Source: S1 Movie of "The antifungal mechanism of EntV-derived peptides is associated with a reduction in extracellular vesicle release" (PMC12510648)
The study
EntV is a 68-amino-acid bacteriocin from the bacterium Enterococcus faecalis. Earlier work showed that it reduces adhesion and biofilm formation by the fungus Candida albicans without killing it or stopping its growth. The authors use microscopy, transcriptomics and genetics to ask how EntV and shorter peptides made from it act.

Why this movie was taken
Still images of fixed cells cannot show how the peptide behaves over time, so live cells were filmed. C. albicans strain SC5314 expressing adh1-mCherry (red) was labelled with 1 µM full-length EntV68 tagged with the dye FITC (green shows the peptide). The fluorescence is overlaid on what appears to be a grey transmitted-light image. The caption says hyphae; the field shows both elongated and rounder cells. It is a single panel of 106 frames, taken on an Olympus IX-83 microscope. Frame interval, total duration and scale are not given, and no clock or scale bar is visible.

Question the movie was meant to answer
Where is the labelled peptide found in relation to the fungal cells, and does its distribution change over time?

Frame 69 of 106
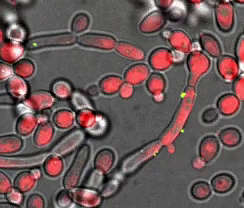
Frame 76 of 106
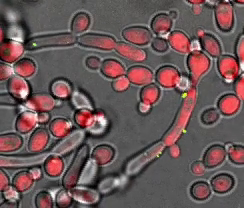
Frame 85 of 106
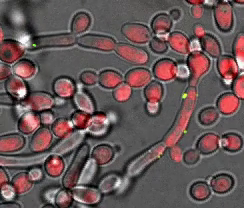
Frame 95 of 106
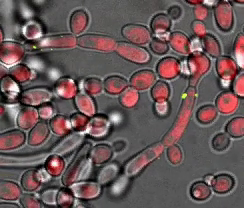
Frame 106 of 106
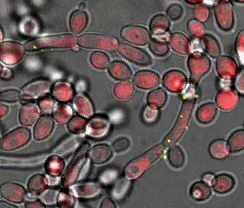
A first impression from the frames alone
A cluster of peptide puncta appears at the lateral bud's base once the bud is nearly full size. Between frames 97 and 103, several strong puncta appear around the distal septum and the bud base, and they persist to the end. The notes favour reorientation, and specks seen earlier just beyond this septum could be the same ones rotated. But the group is brighter than those specks and arrives late in the bud's growth, when neck remodelling, septation or wall exposure would be expected. Peptide recruited to a neck at that stage would link binding to cell-cycle wall changes. This timing link is inference.

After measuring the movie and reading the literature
Late peptide spots partly reflect a filament shifting
Five peptide spots appear on one fungal filament late in the movie, but three of them appear in the very frame in which that filament shifts through focus, and peptide was already on nearby wall when the side bud was just starting, so recruitment to a maturing bud is not shown.

EntV68-FITC forms small foci on Candida filaments. The first reader saw foci come up at a septum and lateral bud base in the last frames and suggested recruitment linked to neck remodelling.

The foci are real. Five sites on one filament rise from background to 57-122 grey levels, three at frame 101, one at 102 and one at 103, and stay. Only two of the five lie at the bud base, in the notch beside the bud; two lie far up the neighbouring cell.

The evidence against a simple account comes first. No z-stack exists. One rigid rotation of the earlier visible specks does not reproduce the new pattern better than chance. Across frames 67-106, filament change and green change are uncorrelated (rho 0.16, P 0.33). Of six abrupt appearances, two came with little filament movement, including one of the two bud-base spots (E); only two of ten strongly changing frames brought a new spot.

Still, three of five spots appear in the frame of largest filament change (0.43, control 0.03), and a fourth in the next frame while the filament is still changing. In that step the bud loses most of its red signal though its outline remains, and the cells on either side of the septum change, while a still yeast pair does not. Roll or tilt revealing wall that already carried peptide is the best reading for those four; the cause is inferred. It covers one of two spots at the bud base. For E, a landing particle or fresh binding is as good or better.

The link to a nearly grown bud fares worse. Spots just beyond this septum are seen at frame 56, when the bud is not yet visible (first bump at 58-59), and are nearly as bright as the late ones at frames 67-69, when it is tiny. The other lateral bud on a filament in this movie shows no base spot (0 of 1), even once its neck looks sharp; weak specks appear then on that filament's side wall instead. In the yeast movie one focus precedes the bud beside it.

The paper already reports foci that appear and disappear, and Fig 3a shows one beside a septum among others elsewhere. Glucan exposure at septa and bud scars is known, but the authors' exposed-glucan test was negative. What remains is a caution from one filament: apparent appearance need not mean binding.

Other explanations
(a) Peptide-bearing particles or aggregates landing, or new local binding without any bud link. For: 2 of 6 appearances (frame 69; E at frame 103) occur with little filament movement. Against: A, C and D appear together in the step with the largest filament change. About 0.2 for A-D, 0.55 for E. (b) Recruitment to a maturing bud neck or septum. For: 3 of 5 new spots lie within 8 px of the septum and the other septum has a flanking pair, both post hoc; E is unexplained by movement. Against: 2 of 5 lie far away; peptide was near this septum when the bud was just starting; 0 of 1 other lateral bud; opposite order at one bud in S2. About 0.06. (c) Encoding or display artefact: local, persistent rises in green and red over dark backgrounds speak against. About 0.02.

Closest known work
PMC12510648 (opened): nearest. Same movie, foci appear and disappear on the surface. Left over here: timing of 5 spots against one filament's shift, which cautions against reading every appearance as binding; not a biological novelty. PMC9765427 (opened passages): C. albicans exposes beta-1,3-glucan at septal junctions, bud scars and lateral puncta; similar sites, but a dectin-1 probe on fixed cells, and the EntV authors call their exposed-glucan marker test negative. PMC5333355 (opened passages): time-lapse of FITC-PuroA, which enters and kills C. albicans; no neck recruitment in passages read. PMC9562342 (opened passages): EntV structure; no localisation in passages returned. Abstracts only: PMC6882867 (Phr1p-GFP at neck and septum), PMC4767323 (filament division imaging).

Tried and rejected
Rigid rotation or axial shift of earlier visible specks: partial match, not better than chance. General link between filament change and green change: none (rho 0.16, P 0.33). Event test: by frame P 0.09, by spot P 0.025, one step dominates. Whole-field focus jump: rejected at frame 101, still cells unchanged; the change at frames 91-92 was field-wide (control 0.32-0.36), so the earlier spots' fading may involve a field change. My earlier statement that 4 of 5 spots appeared in one frame is withdrawn: it is 3 of 5. Centreline landmarks were placed by hand, error about 2-3 px.

